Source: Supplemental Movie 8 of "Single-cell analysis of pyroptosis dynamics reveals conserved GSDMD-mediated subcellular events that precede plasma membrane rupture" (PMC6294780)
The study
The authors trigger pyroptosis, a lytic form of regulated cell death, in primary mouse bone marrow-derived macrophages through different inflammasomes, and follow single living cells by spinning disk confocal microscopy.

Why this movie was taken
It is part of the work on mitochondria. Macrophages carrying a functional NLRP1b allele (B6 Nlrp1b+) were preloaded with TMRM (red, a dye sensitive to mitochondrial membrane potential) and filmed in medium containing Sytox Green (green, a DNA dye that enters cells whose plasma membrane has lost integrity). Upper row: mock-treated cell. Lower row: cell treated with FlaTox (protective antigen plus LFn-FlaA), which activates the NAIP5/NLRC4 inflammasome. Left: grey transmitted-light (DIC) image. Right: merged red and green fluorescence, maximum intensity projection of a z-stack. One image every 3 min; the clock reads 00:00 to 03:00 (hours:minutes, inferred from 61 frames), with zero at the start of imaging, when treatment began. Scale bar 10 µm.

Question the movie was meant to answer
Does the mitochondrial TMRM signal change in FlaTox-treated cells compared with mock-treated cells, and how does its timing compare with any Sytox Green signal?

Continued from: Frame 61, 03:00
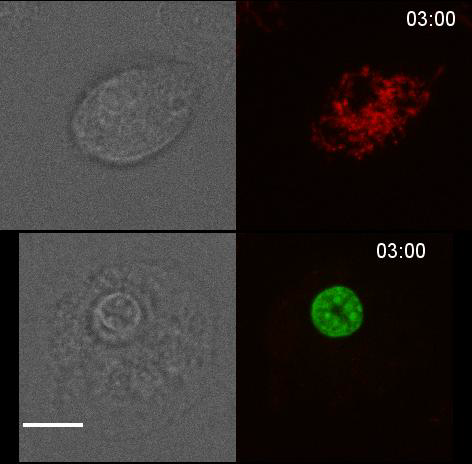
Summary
TMRM accumulates in mitochondria whose respiratory chain keeps the matrix negative, while Sytox Green reaches DNA only once the plasma membrane is permeable. From other work, FlaTox delivers flagellin to the cytosol, NAIP5/NLRC4 activates caspase-1, and cleaved gasdermin D perforates the plasma membrane; none of these proteins is seen here. Until 01:48 the FlaTox-treated macrophage moves its nucleus back and forth, by micrometres at first and less later, and repeatedly gathers, spreads and rejoins TMRM-bright mitochondria around it, without sustained, cell-wide fragmentation. The mock cell remodels too. Between 01:48 and 01:51 the treated cell's mitochondrial TMRM signal collapses to a faint haze, and its nuclear outline sharpens in transmitted light. Sytox Green is barely detectable in the nucleus at 01:54, then climbs for about half an hour and flattens from around 02:27. The treated nucleus stays in place, shrinks and rounds in one piece, and the flat, granular cell body persists to 03:00 without TMRM recovery. The mock cell stays energized, motile and Sytox-negative throughout.

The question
Yes: FlaTox-treated mitochondria lose TMRM, whereas mock mitochondria keep it for three hours. TMRM is bright at 01:48 and nearly gone at 01:51 with no Sytox Green; faint nuclear Sytox follows at 01:54. Loss therefore precedes detectable Sytox by one frame, with a true gap of at most about six minutes. The movie answers the change and its order clearly for this pair of cells, but generality and cause only partly. The companion movie of a LeTx-treated cell shows the same order with a longer lag: TMRM dims at 01:36, is gone by 01:39, and faint Sytox follows at about 01:48. DNA staining may lag the first gasdermin D pores, and plasma membrane depolarization also releases TMRM, so mitochondrial failure need not come before plasma membrane damage. Key frames are 01:48, 01:51, 01:54 and 02:15, with mock at 03:00.

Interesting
1. Most TMRM leaves the cell within three minutes, after mitochondria look beaded at 01:48. This could mean near-synchronous depolarization triggered by calcium or ion flux, or direct gasdermin D damage, since gasdermin D fragments can permeabilize mitochondria (PMC6459836). The speed is certain, the cause is not, and the beading is weak evidence. Second-scale imaging of TMRM with calcium and plasma membrane voltage reporters, in wild-type and *Gsdmd*-deficient cells, could separate them.

2. The permeabilized nucleus shrinks from about 10.5 to 8.8 µm and changes from oval to nearly circular, but keeps its chromocentre pattern. Ion exchange, loss of soluble nuclear protein or dye binding may compact chromatin without apoptotic fragmentation. I am fairly sure of the shrinkage, though it is measured in projection and the first stained frames are faint. Histone-GFP volumes with different external ions or a caspase-3 inhibitor would test this.

3. Neighbours in the treated field still have TMRM-bright, thread-like mitochondria after this cell dies: threads recur at the field edge from 00:09 to 02:57, and a brighter group appears at 02:51-02:54. Cells may differ in toxin uptake or NAIP5/NLRC4 threshold, or some may have arrived later. Confidence is low, because only edges of cells are seen and their identity cannot be followed. Tracking many cells with labelled toxin and a caspase-1 reporter would show which.

